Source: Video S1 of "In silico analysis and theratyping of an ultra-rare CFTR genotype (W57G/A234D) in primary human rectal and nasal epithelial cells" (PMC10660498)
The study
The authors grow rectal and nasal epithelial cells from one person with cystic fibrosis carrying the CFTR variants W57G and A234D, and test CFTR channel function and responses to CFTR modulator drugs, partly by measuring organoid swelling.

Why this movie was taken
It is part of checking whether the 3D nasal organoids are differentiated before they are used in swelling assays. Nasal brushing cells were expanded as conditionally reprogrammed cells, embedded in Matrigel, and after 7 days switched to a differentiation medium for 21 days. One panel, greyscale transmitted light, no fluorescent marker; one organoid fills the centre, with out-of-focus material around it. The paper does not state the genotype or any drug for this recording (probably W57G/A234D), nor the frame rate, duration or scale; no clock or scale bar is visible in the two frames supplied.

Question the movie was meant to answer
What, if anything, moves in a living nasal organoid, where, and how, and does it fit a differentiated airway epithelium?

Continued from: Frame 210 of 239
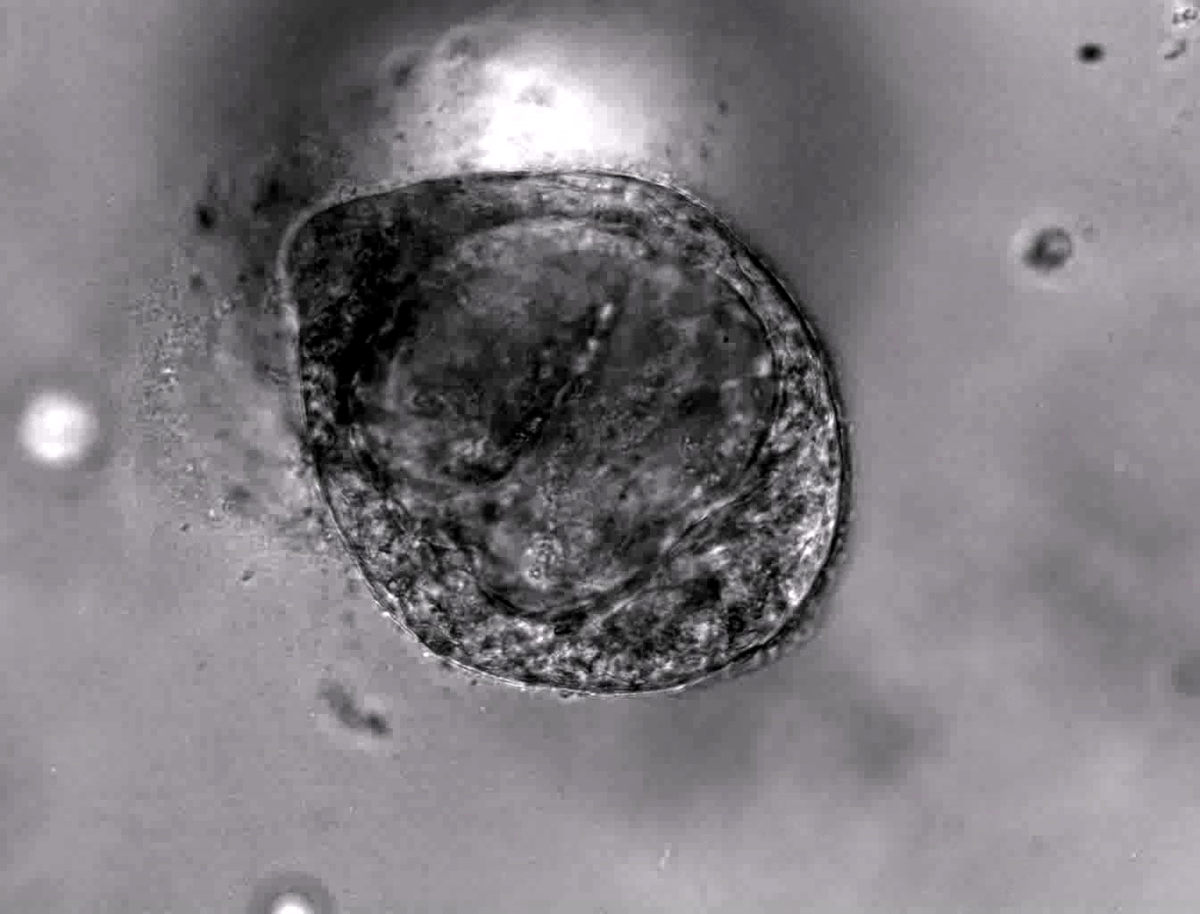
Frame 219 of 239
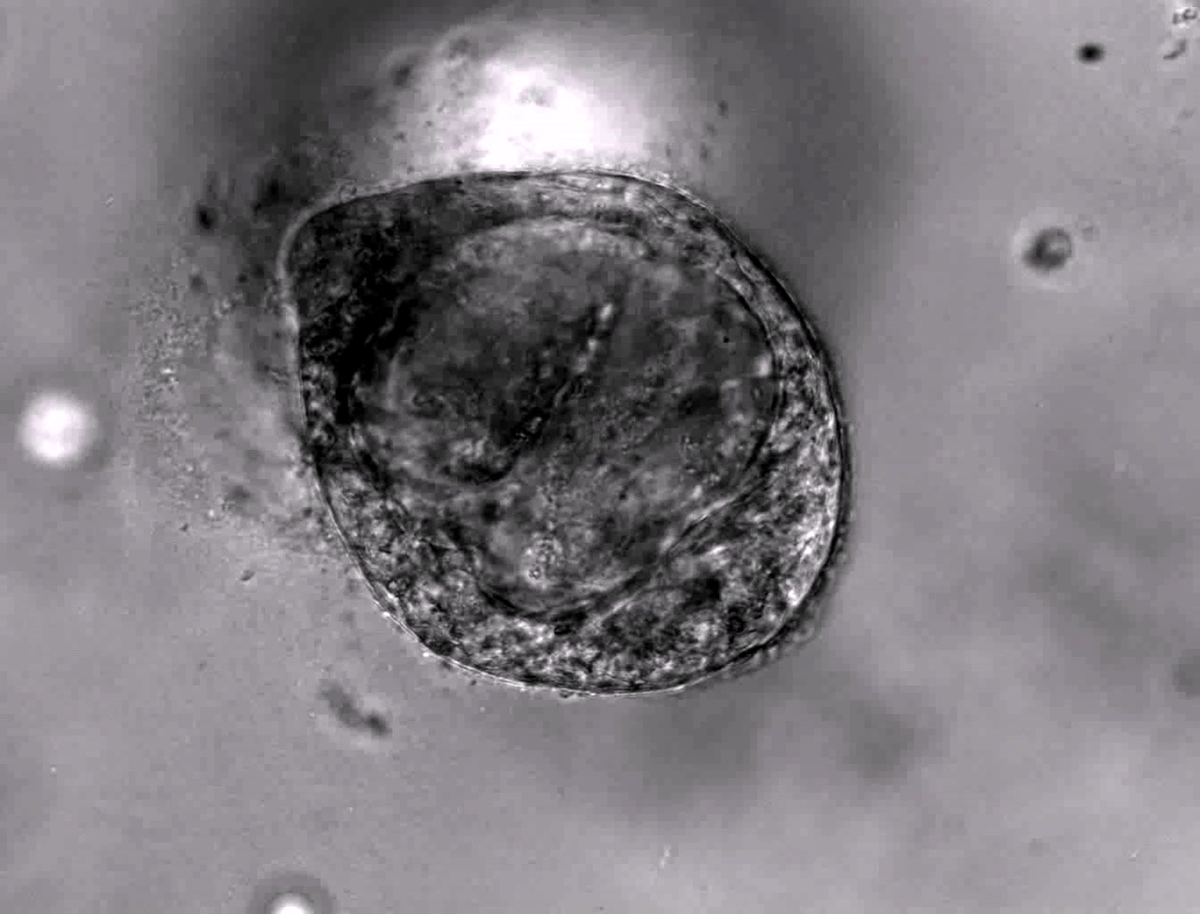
The luminal border keeps flickering over these nine frames, strongly where the thin flank meets the thick one and more weakly at the far end of the thick flank, so the probable ciliary beat does not depend on how sharp the recording is. The diffuse sharpening of luminal texture is separate: it is the video recovering from the last reset, with no swirl or directed drift.

The wall, the lumen outline, the streak with its bright bead, and the tiny dark granule and pale mark beside the thin flank all hold their places. The luminal contents are still best explained as held in mucus, or as cells above or below the midplane.

Along the top and thin flank, the outer edge also carries a faint, fine roughness toward the gel, so the fuzzy margin is not confined to the thick flank. It shows no stroke or travelling wave, so adherent matrix or out-of-focus wall probably explains it.

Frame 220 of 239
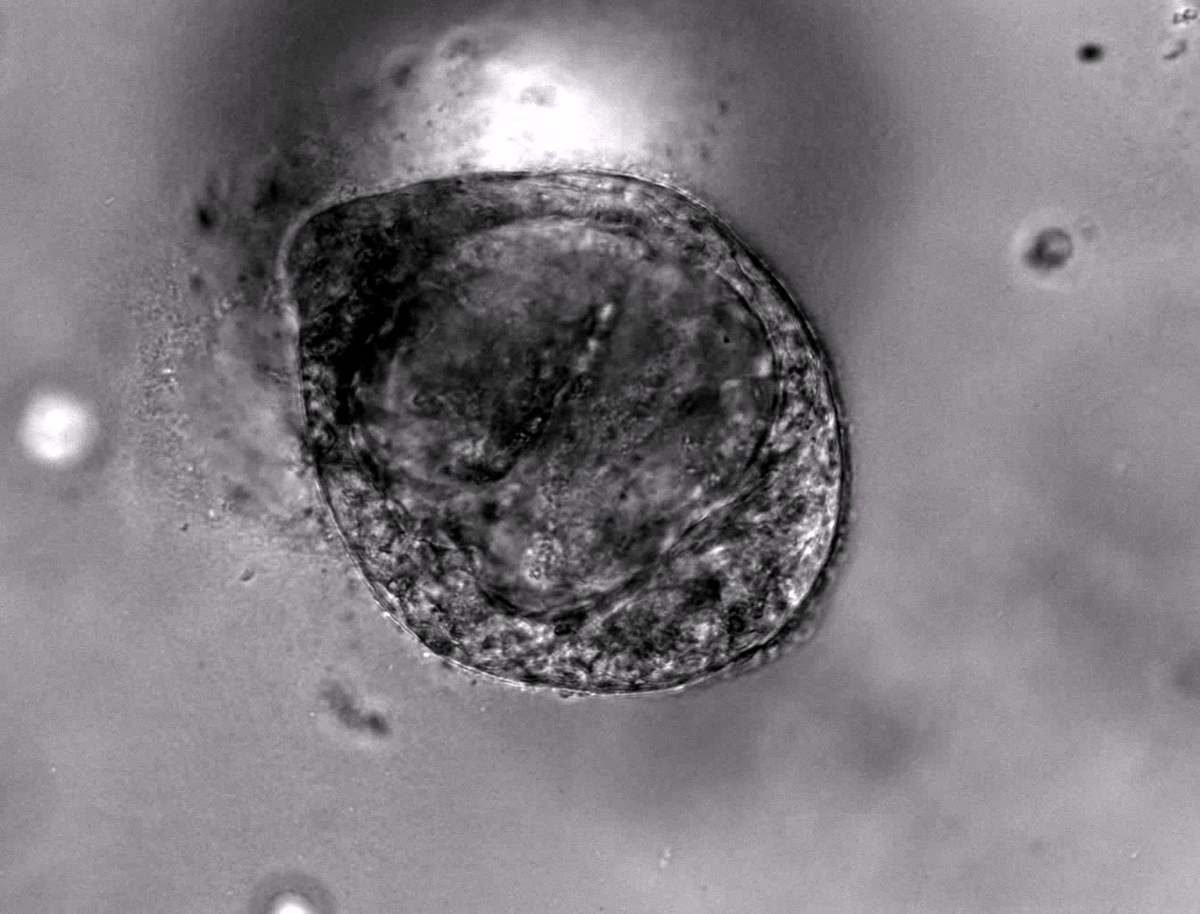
The luminal border moves between these two consecutive frames: the spot on the thick flank changes strongly, while the one near the thin flank changes less, as expected if separate groups of cilia are at different points in their strokes. Fine detail also returns at once to the wall, the lumen and the cell-free gel, but that refresh is general and cannot account for so local a change.

The wall, the luminal streak and the tiny dark granule beside the thin flank stay in place. In the sharper view, the granule cluster near the lower inner border reads as a compact, rounded group of tiny refractile grains. It could be a shed or dying cell held in mucus, or a granule-filled cell of the wall lying above or below the midplane. Secretory cells in airway epithelium do pack mucin granules, but unlabelled contrast cannot identify one here. The grains keep their arrangement, so nothing is stirring them detectably.

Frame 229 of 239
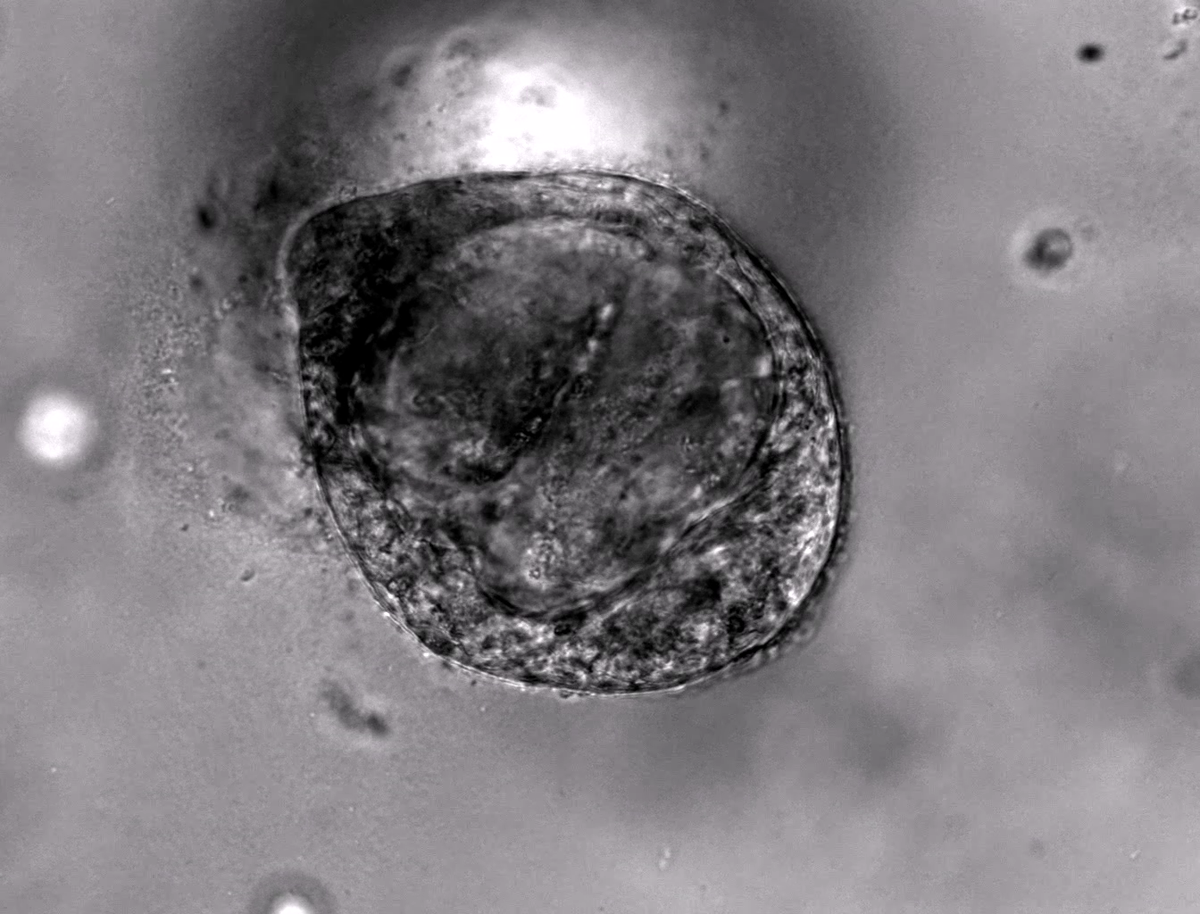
The probable ciliary beat is especially clear over these nine frames, because fine detail survives well inside the organoid: the two strong spots on the luminal border alternate in each run of new pictures, with weaker flicker at the far end of the thick flank and beneath the granule cluster.

The wall, the streak with its bright bead and the compact granule cluster all stay in place. Since the recording preserves the rapid border movement, blurring is a weak explanation for the stillness of larger structures. The grains of the cluster do not shuffle relative to one another, although the border beneath it flickers, which fits contents held inside a cell or in dense mucus.

Within the thick flank, the rounded, granular compartments between the inner and outer borders also keep their arrangement. They may be several cells stacked or cut obliquely, but without markers they cannot be assigned to basal, secretory or multiciliated types.

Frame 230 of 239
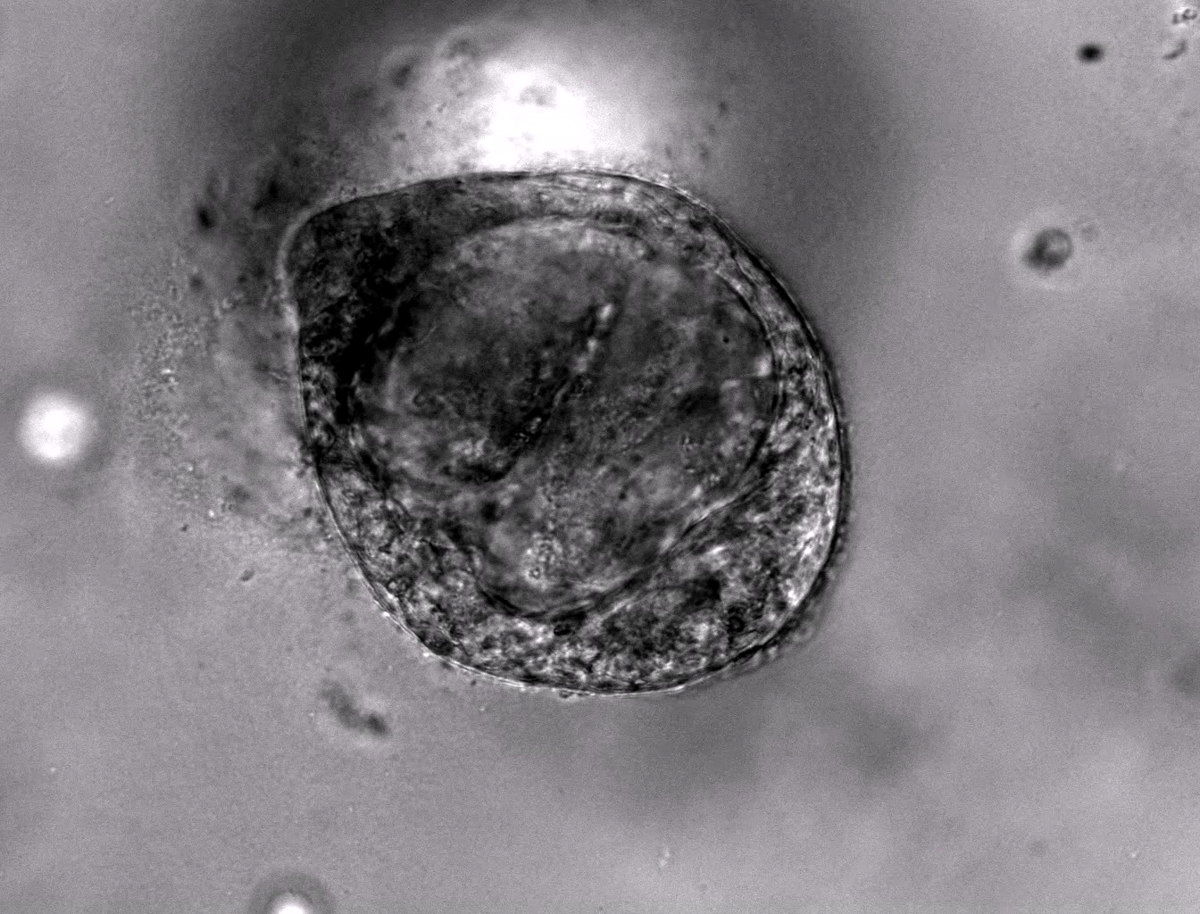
The luminal border changes strongly between these two consecutive frames, at the spot near the thin flank and at the one on the thick flank, by several times the change in texture elsewhere. That general change is shared with the cell-free gel and is another video refresh; the two spots are where cilia are probably beating.

The wall, both of its borders, the bead on the luminal streak and the compact granule cluster keep their positions. The newly drawn frame puts the grains of the cluster, and the small ring-shaped bodies in the wall on the debris-facing side, where they were before, so the contents are probably truly held in place. The rings could be vacuoles, vesicles or small rounded cells, which unlabelled contrast cannot distinguish.

A fixed position after a refresh argues against net luminal transport even while strokes continue at the border.

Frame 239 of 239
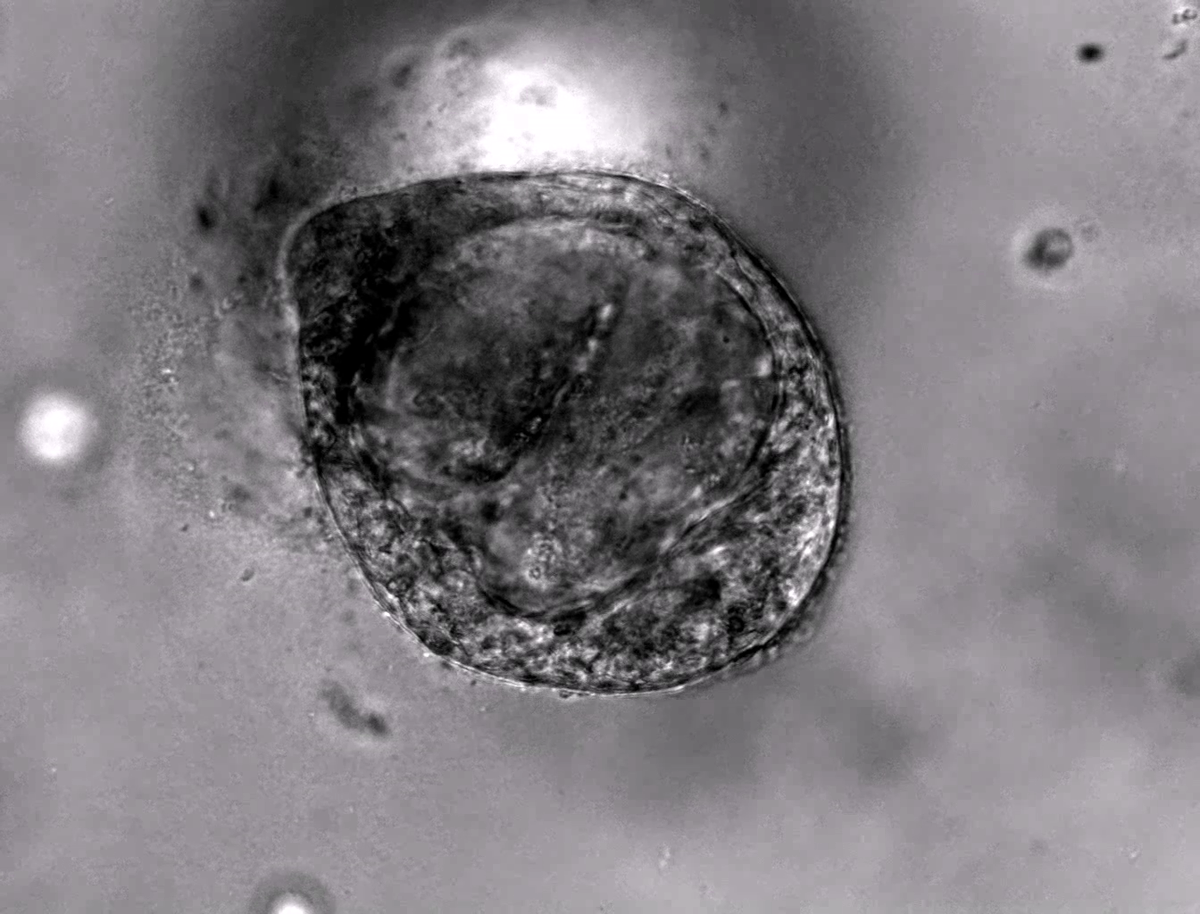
The organoid ends the movie with its luminal border still flickering at the same spots and at much the same strength as at the start, so the cilia that probably cause it have neither stopped nor tired. The architecture is also unchanged: any outward displacement of the wall since the first frames is about a thousandth of the organoid's width, too little to separate from focus drift, and the streak and granule cluster stay in place. Fine grain fades from gel and lumen as the video is compressed.

Along the lower part of the thick flank, the scalloped outer band resolves into a row of small, rounded bumps that keep their spacing and shape. They are more likely surface blebs, adherent matrix or out-of-focus wall than cilia, since no stroke appears there.

Rhythmic movement confined to the apical side of a closed, lumen-containing epithelium fits multiciliated cells, and so a differentiated airway epithelium. It is not accompanied by visible transport, and the unchanged size says little about CFTR without a time scale or stimulus.

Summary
Nasal epithelial cells have built a closed organoid in Matrigel, with a continuous wall around a lumen. In differentiated airway epithelium, CFTR-dependent secretion hydrates mucus, secretory cells supply mucins, and multiciliated cells move both with ATP-driven ciliary strokes. Here the architecture and a rapid movement at the luminal border are evident.

From frame 1 to frame 239 (no clock gives real times), small spots on the inner border brighten and darken rhythmically, most clearly where the thin flank meets the thick one and farther along the thick flank. The rhythm is about 0.40–0.41 cycles per frame, or one cycle in roughly two and a half frames, and its strength stays steady throughout. Beating cilia are the best explanation, although single cilia are not resolved.

Nothing larger moves. The wall and overall size do not measurably change, and the luminal streak with its bright bead, the granule cluster and a tiny dark granule beside the thin flank keep their places. Luminal contents are therefore probably held in mucus or belong to cells above or below the midplane. A slight shake and slow drift of the whole field are shared with particles in the gel, and diffuse changes in grain are compression; neither explains the border spots. The absence of swelling says little about CFTR without a time scale or a known stimulus.

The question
Something does move: discrete patches of the luminal border swing rapidly to and fro, each at its own stable rhythm, while the outer surface, the wall and the visible luminal contents stay still. The movement is present in all intervals and clear in consecutive pairs such as 69–70, 219–220 and 229–230. It has a different rhythm from the whole-field shake, and it continues through episodes of compression. Its place on the apical side, its speed and its regularity fit ciliary beating, and so support a differentiated airway epithelium containing multiciliated cells. Without a frame rate the beat frequency is unknown. At 25–30 frames per second it would be 10–12 strokes per second, but sampling this sparse could also disguise a faster beat, and ten-frame blocks contain repeated pictures. Markers would be needed to confirm cell types, and one organoid does not show how common the activity is.

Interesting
1. Cilia seem to beat without moving the luminal contents. In another nasal organoid, fluid and mucus circle within the lumen (PMC7349680), and in cystic fibrosis airway cultures mucus slows the beat, which recovers when mucus is washed away (PMC6467870). Here the contents, including a streak that continues into a hooked line (frames 170 and 239), may be an epithelial fold, cells outside the midplane or poorly hydrated mucus. I am confident that they are fixed, not of the cause. Luminal tracer beads, MUC5AC/MUC5B staining and a mucolytic or CFTR modulator would test it.

2. Two spots on the inner border, one on the thick flank near its junction with the thin flank and one past the granule cluster, share the same rhythm (about 0.403 cycles per frame) and keep a nearly constant phase difference, although another strong spot runs slightly faster. They may be coupled through fluid, mucus or the tissue, or match by chance. Confidence in the shared rhythm is moderate; in coupling, low. Uncompressed high-speed imaging at several focal planes would separate these.

3. The outer edge of the thick lower flank carries a fuzzy, scalloped band (clear in frame 239), but no rhythmic movement appears there, while it does on the luminal side. That favours inward apical polarity and makes adherent matrix, blebs or out-of-focus wall the likelier explanation. Confidence is moderate, because compression could hide a faint stroke. Acetylated tubulin, ZO-1 and integrin staining would settle it.

